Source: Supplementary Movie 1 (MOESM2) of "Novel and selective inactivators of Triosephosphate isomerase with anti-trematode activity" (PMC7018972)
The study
The authors screen an in-house collection of small molecules against triosephosphate isomerase, a glycolytic enzyme, from the liver fluke Fasciola hepatica, and test selected compounds on living Fasciola and Schistosoma mansoni flatworms in culture.

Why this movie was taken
It shows adult S. mansoni kept in a culture well with compound 187 (a sulfonyl-1,2,4-thiadiazole) at 10 µM according to the caption; the Methods give 5 µM for the adult screen. A separate movie shows control adults. The worms were 42 days old, grown in hamsters, and placed at about five males and two females per well in Basch medium at 37 °C. Single panel, transmitted light on an inverted microscope, no fluorescent marker. Worms were examined at 4, 8 and 24 h of exposure; which time this is, the frame interval and the scale are not given. The sexes and body parts are not labelled.

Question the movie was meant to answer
How do adult worms exposed to the compound look and move, and do their oral and ventral suckers hold to the floor of the well?

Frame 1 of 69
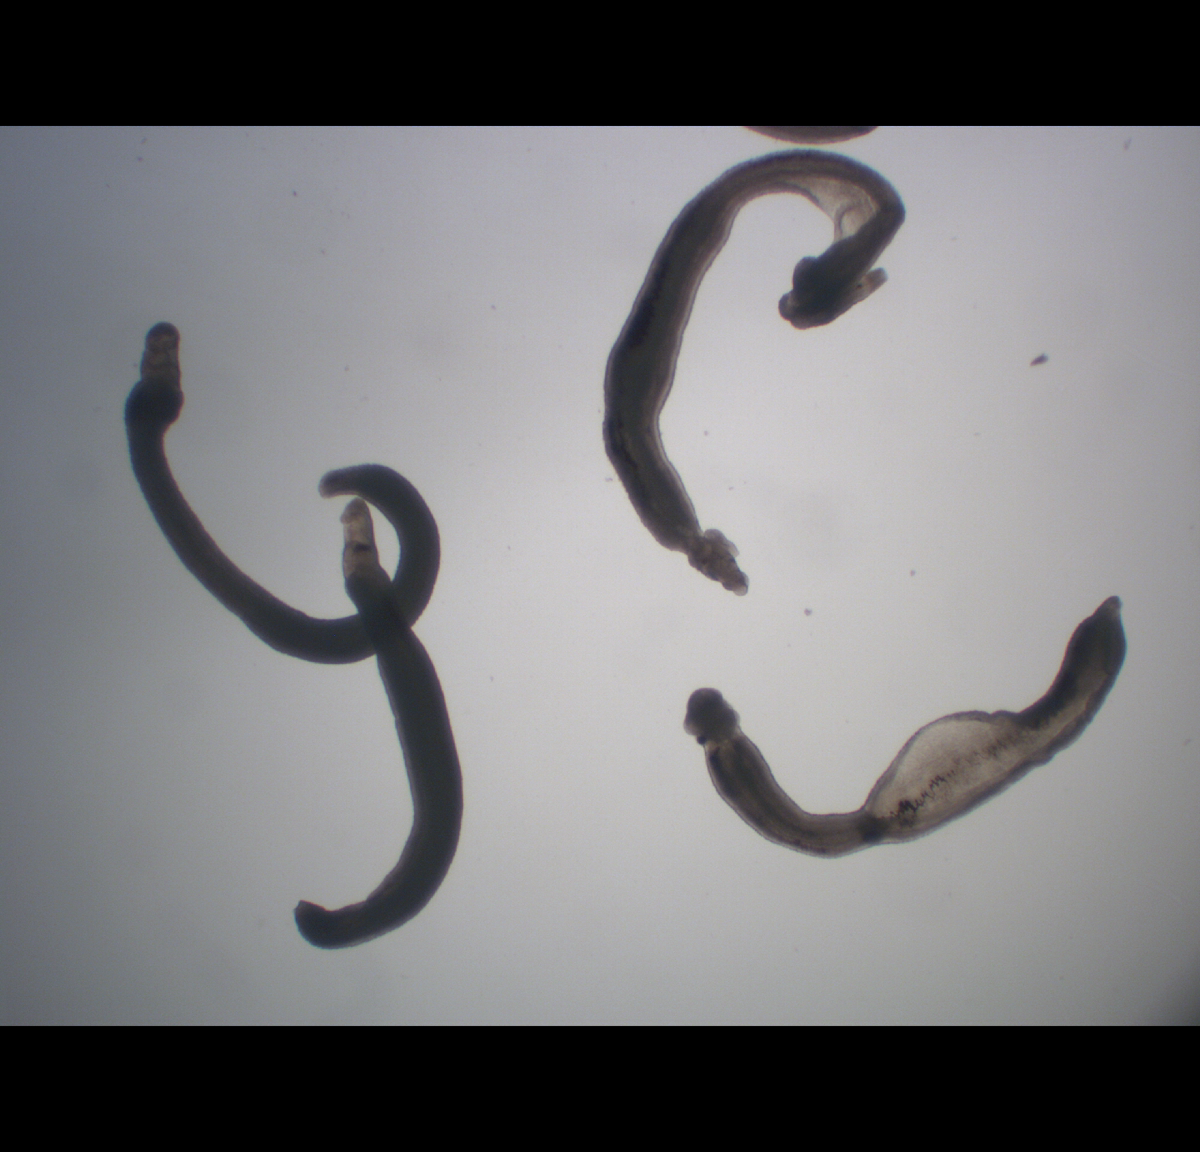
Adult *Schistosoma mansoni* are blood flukes whose movement and grip come from muscle: circular and longitudinal layers beneath a syncytial tegument, plus muscular oral and ventral suckers near the front. The male folds its flattened body into a gynecophoric canal that holds the thinner female, and in the mesenteric veins its suckers anchor the pair against blood flow. Adults are known to rely heavily on glycolysis of host glucose, in which triosephosphate isomerase converts DHAP to glyceraldehyde-3-phosphate. The experiment asks whether worms exposed to compound 187 still move and attach, though these behaviours alone cannot show that the enzyme was the target.

Four worms are mostly in view, all probably males from their stout bodies, and none is clearly paired. Two keep their bodies rolled into dense tubes behind pale, narrow forebodies. The other two have partly unrolled: thin, translucent body wall is exposed, and in one a dark, jagged line probably marks gut containing haemozoin from digested blood. This uneven opening, with a constriction beside it, suggests poorly coordinated muscle tone, but a passing contraction could look the same. No sucker is visibly flattened against the floor, yet one still frame cannot establish detachment or paralysis.

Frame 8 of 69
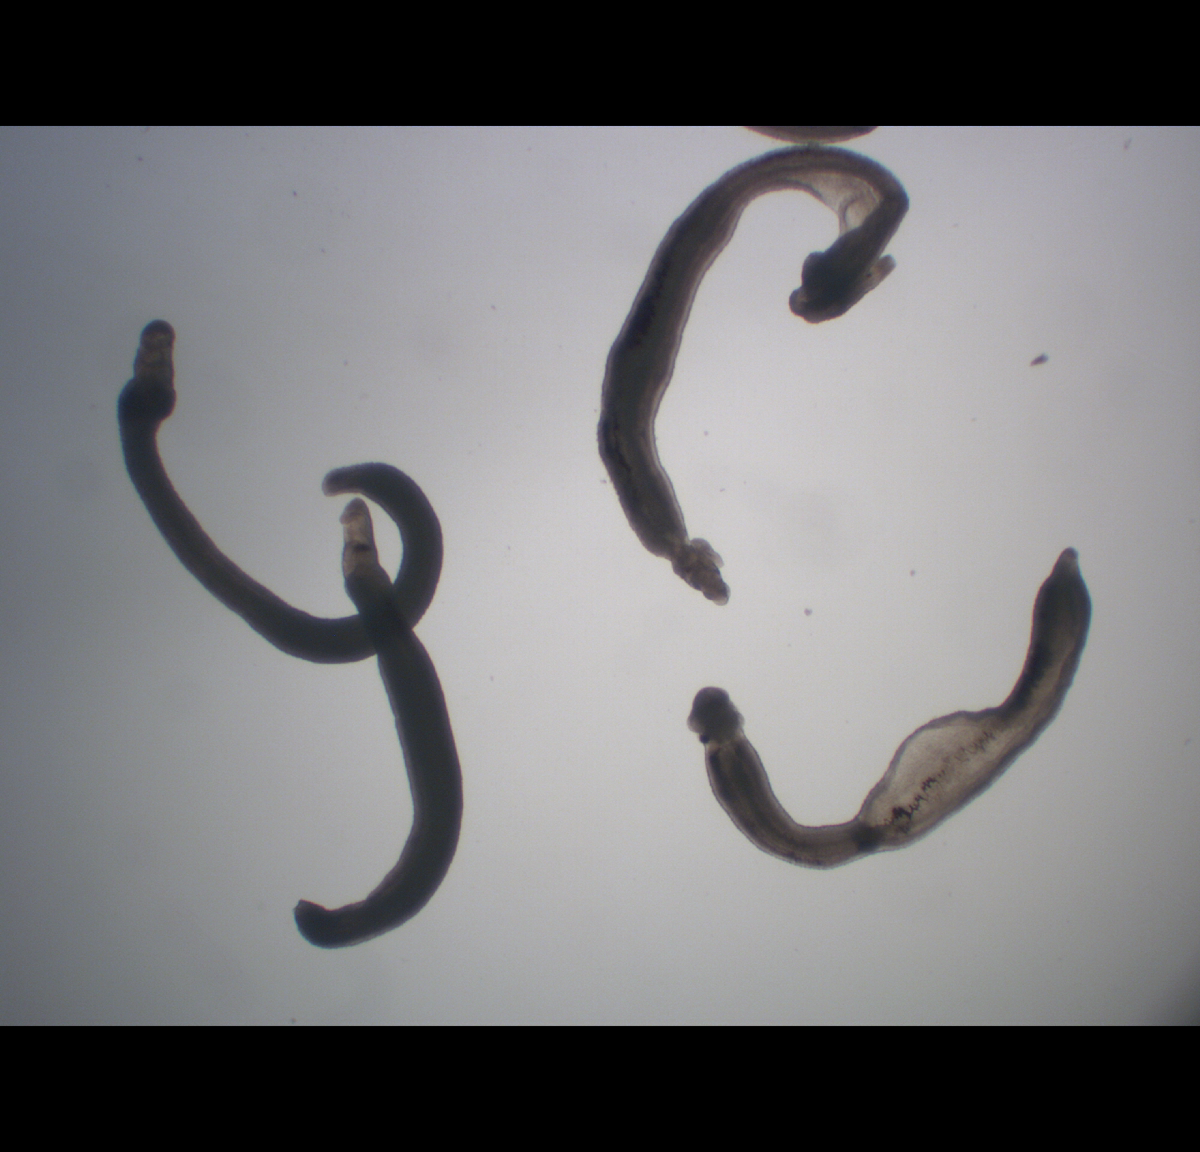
The two partly unrolled worms are still alive and their body-wall muscle still works, but the movement is slow bending in place and the two bend in opposite directions. In the lower one, the tapered end, probably the tail, swings steadily inward and closes the body into a tighter U, as expected if longitudinal fibres contract on the inner side of the curve. Its thin, opened region narrows slightly, while the dark constriction beside it stays put; a sustained local contraction now looks more likely than a brief passing one.

The upper worm opens instead: its narrow, lumpy end drifts outward and its folded end moves away from it, so the gap between the two ends widens by about 7%. Inner fibres are probably relaxing there, and the lumpy end is not firmly held to the floor. Of the rolled worms, one shifts its pale forebody slightly and the other barely moves. Because debris stays fixed and the worms move differently, field drift is not the cause. No forebody shows a clear reach, grip and pull. Weakened but persistent motility would fit a compound effect, although calm control worms could also bend slowly.

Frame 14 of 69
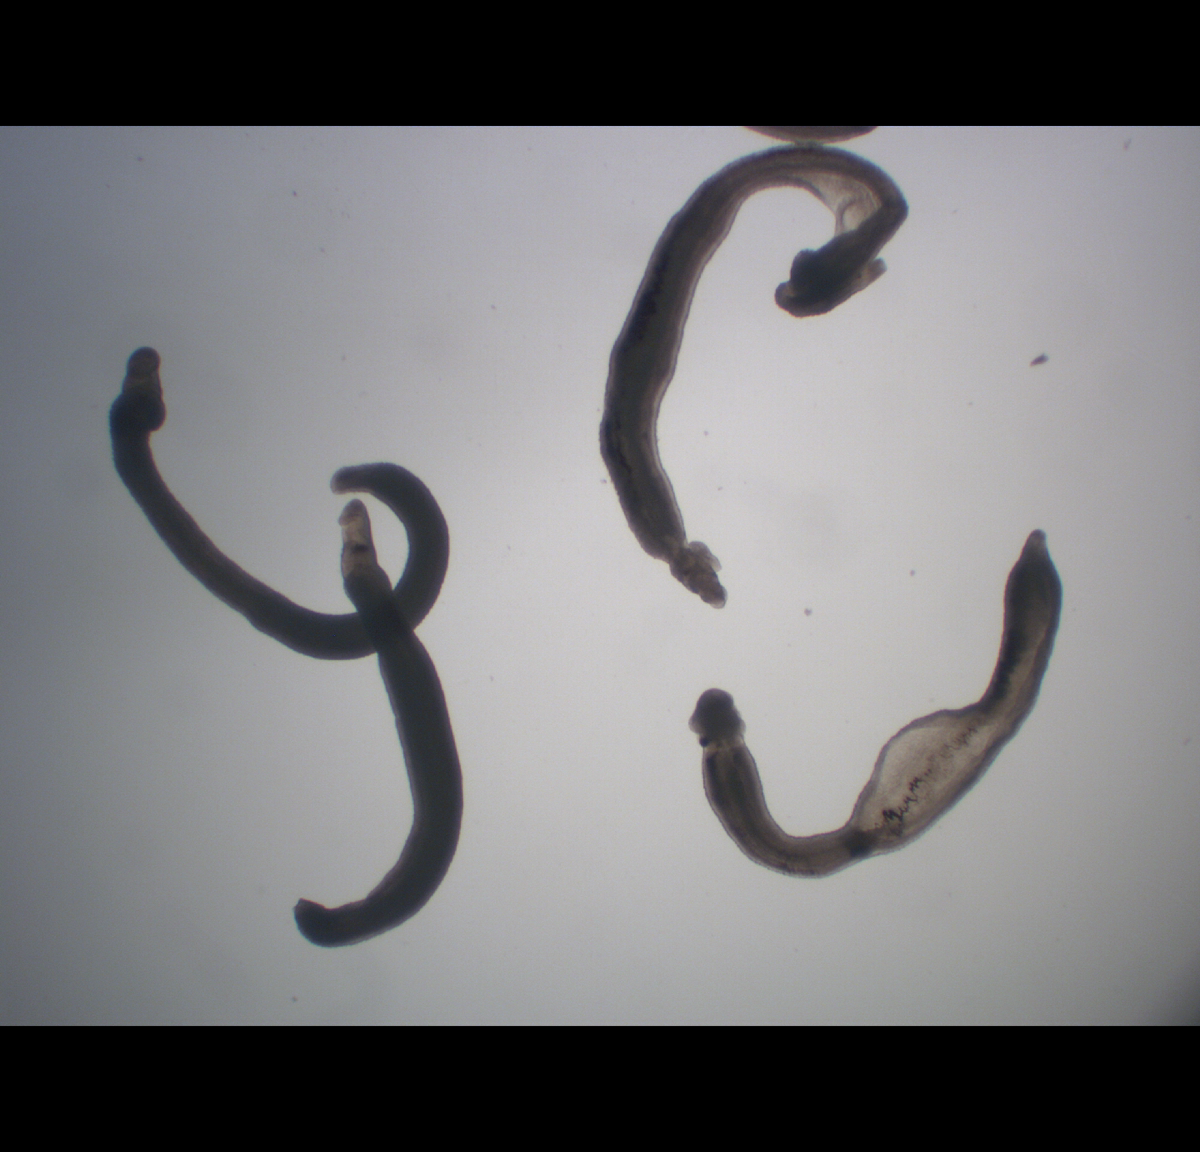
The body-wall muscle keeps working slowly and worm by worm, producing bending and shortening but no crawling. In the lower, partly unrolled male, the probable tail swings further inward and the bend deepens, but the stroke is slowing to less than half its earlier pace. The knobbed opposite end barely moves; it could be held by a sucker or simply resting, and nothing here separates the two. The constriction persists as the body bends around it, which further supports sustained local contraction.

The clearest new movement is in one rolled male: its pale forebody shortens by almost a quarter and draws back toward the thicker trunk, probably through longitudinal muscle contraction. Because the front tip moves freely, the oral sucker is unlikely to be gripping the floor. A normal crawl would also include withdrawal, but here no extension and reattachment follow so far.

The upper worm's opening stroke runs out: its lumpy end stops drifting outward, while its folded end turns slightly inward. The other rolled male stays essentially still. Contractile capacity therefore survives, which argues against complete paralysis in at least three worms.

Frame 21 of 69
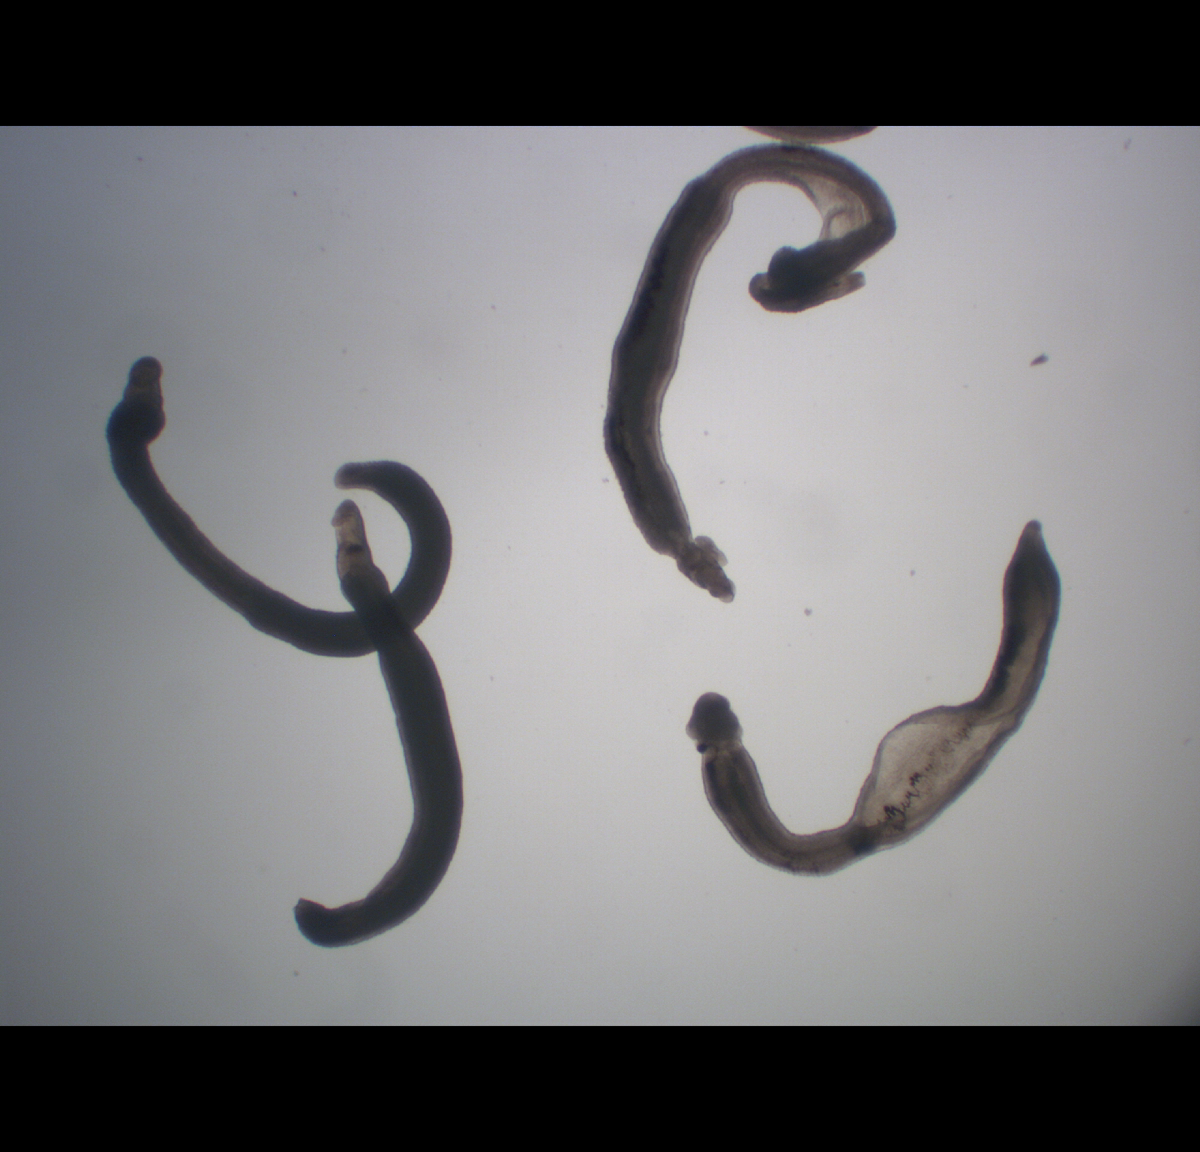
The body-wall muscle contracts and then relaxes: both partly unrolled males flex closed and partly reopen, while neither crawls. In the lower one, the probable tail continues inward, then reverses and swings back almost to where this interval began. In the upper one, which had been opening, both the folded end and the lumpy end now move inward, reach their closest point slightly later than the lower worm, then both begin to return. Longitudinal fibres on the inner side of the curve probably shorten and release, with opposing muscle or body-wall recoil reopening it. The different timing argues against shared fluid motion, and the reversals show that each inward or outward swing is one phase of a slow bend.

The constriction stays fixed throughout, so it remains a separate, persistent feature.

The upper worm's lumpy, narrow end may be its forebody; if so, its freely swinging suckers are not gripping. One rolled male's forebody holds its shortened length and is drawn back a little together with the front of the trunk, without reaching forward again, while the other's tilts slightly. Weak motility therefore persists in all four, without visible propulsion.

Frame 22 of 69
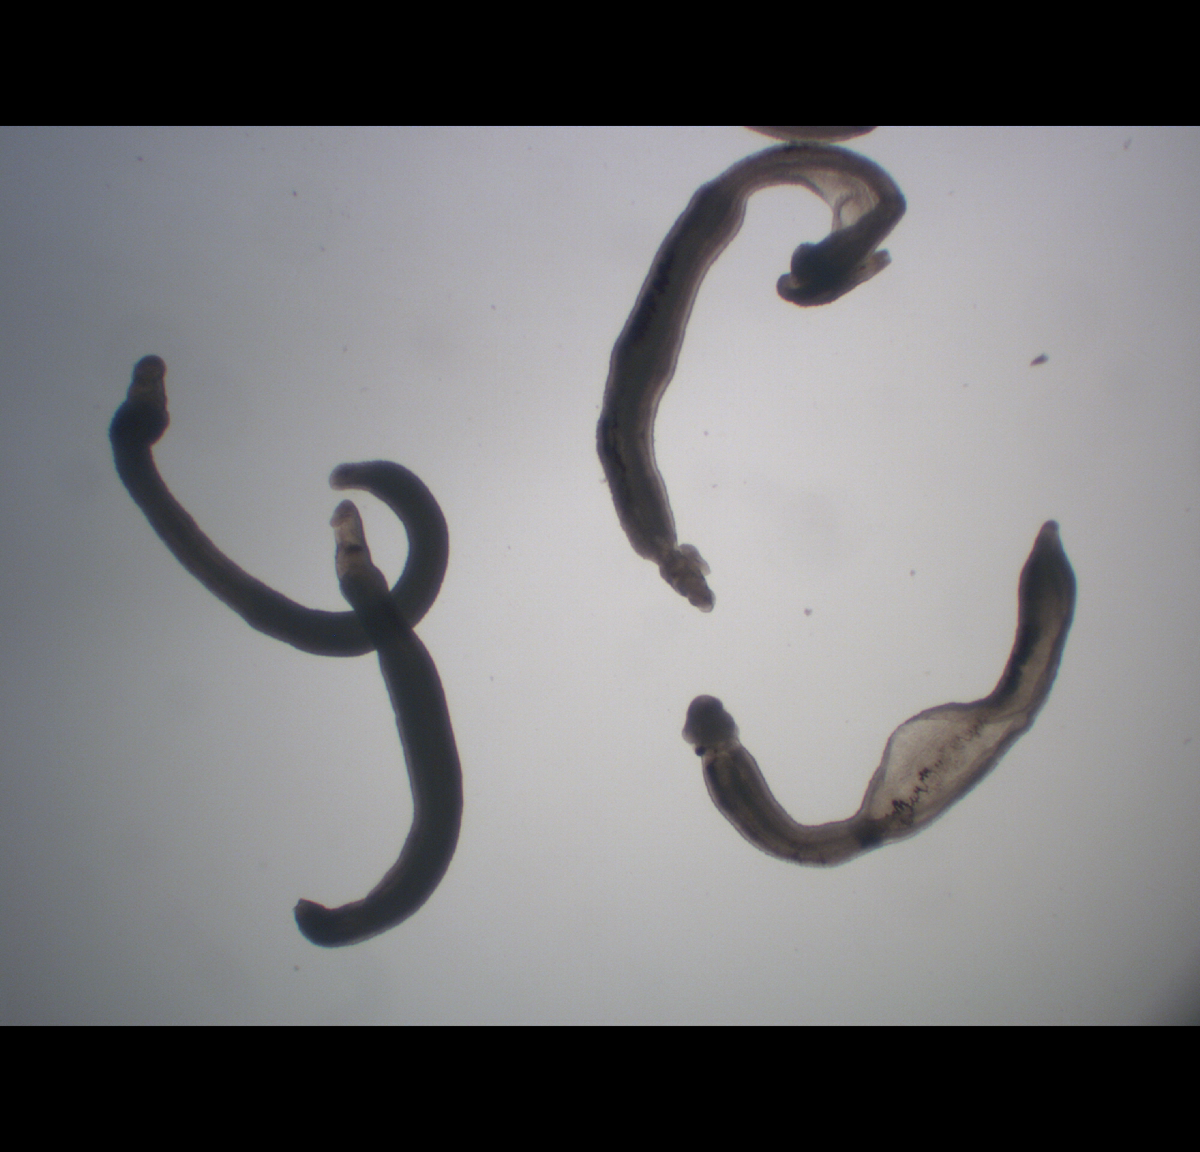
Both partly unrolled males are now in the release phase of their bend, with longitudinal muscle on the inner side of the curve probably relaxing while opposing fibres or elastic recoil straighten the body. In the upper worm, the folded end and the lumpy end swing apart within this one frame step. In the lower worm, the probable tail moves outward, the floor of the U lifts slightly and the constriction keeps its place along the body. The ends of each worm move in opposite directions, so a simple drift of the medium does not explain the opening.

The lumpy end carries a flap beside its tip, which could be the stalked ventral sucker near the oral sucker. If so, neither is fixed to the floor as the forebody sweeps across it. The lower worm's knobbed end also shifts slightly, which weakens the earlier possibility that a sucker anchors it. The rolled males barely move. Bending is reversible, but still produces no crawling.

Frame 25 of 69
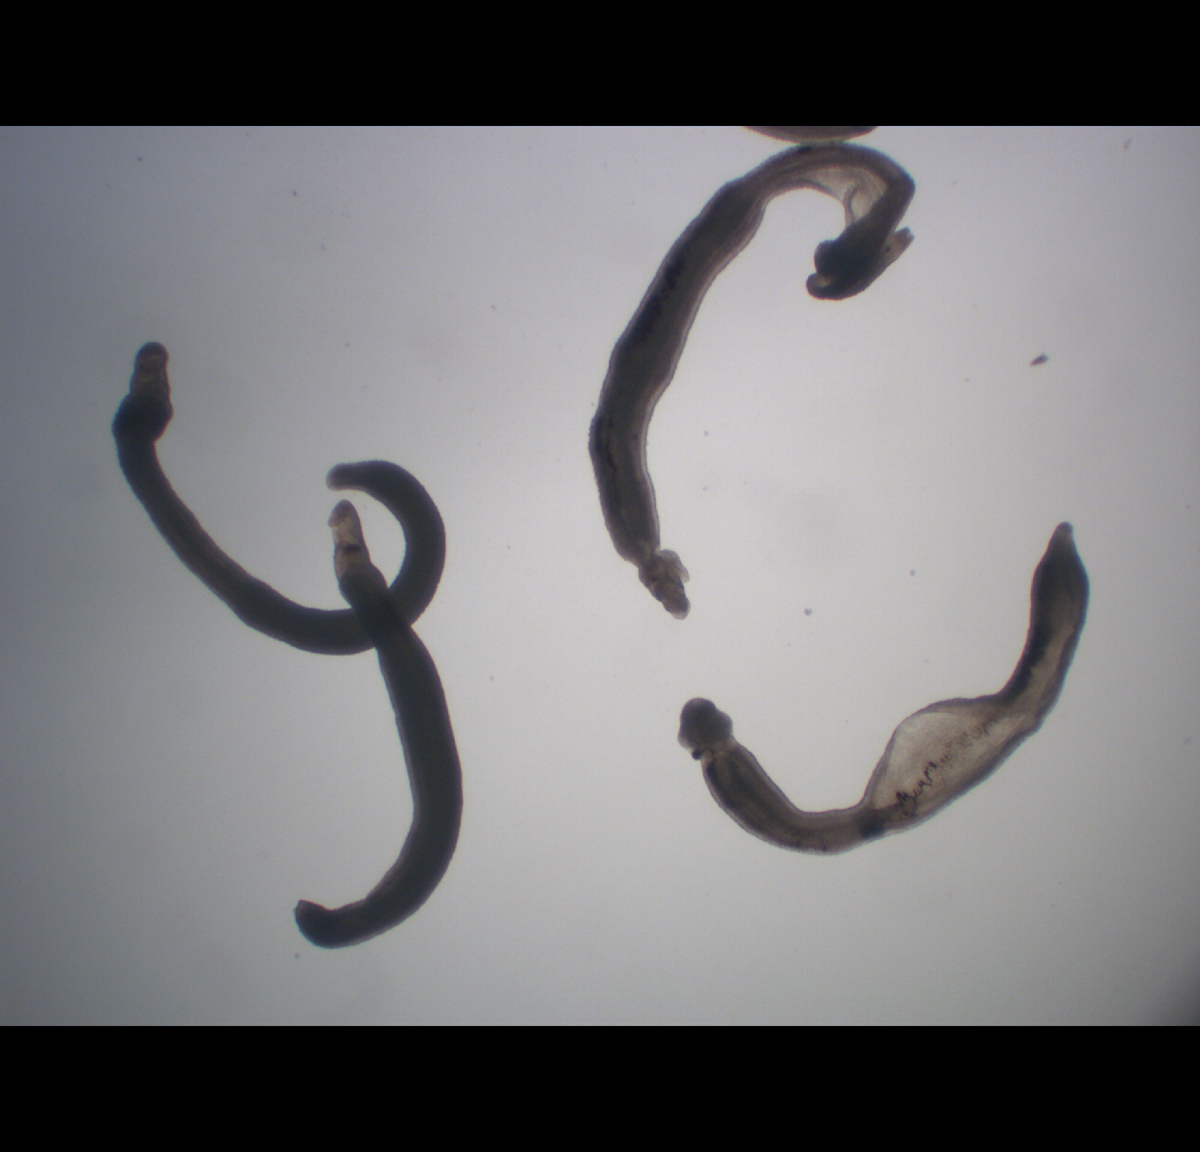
The opening stroke is running out in both partly unrolled males, as the inner longitudinal fibres release and the opposing fibres or elastic recoil straighten the body. In the upper worm, the lumpy and folded ends separate quickly at first, then barely move by the end of the interval. In the lower worm, the probable tail swings outward by a smaller amount while the knobbed end edges the other way, and the constriction still does not relax.

The new event is in the rolled male with the curled rear. Its pale forebody lengthens away from the darker, thicker trunk, which hardly shifts, so this is mostly true extension, probably by circular muscle squeezing the forebody while longitudinal fibres relax. This updates the earlier picture of retraction without any forward reach: front-end muscle can still extend. The tip shows no clear grip and the trunk is not pulled after it, so this remains part of a crawling cycle rather than locomotion. The other rolled male is almost still.

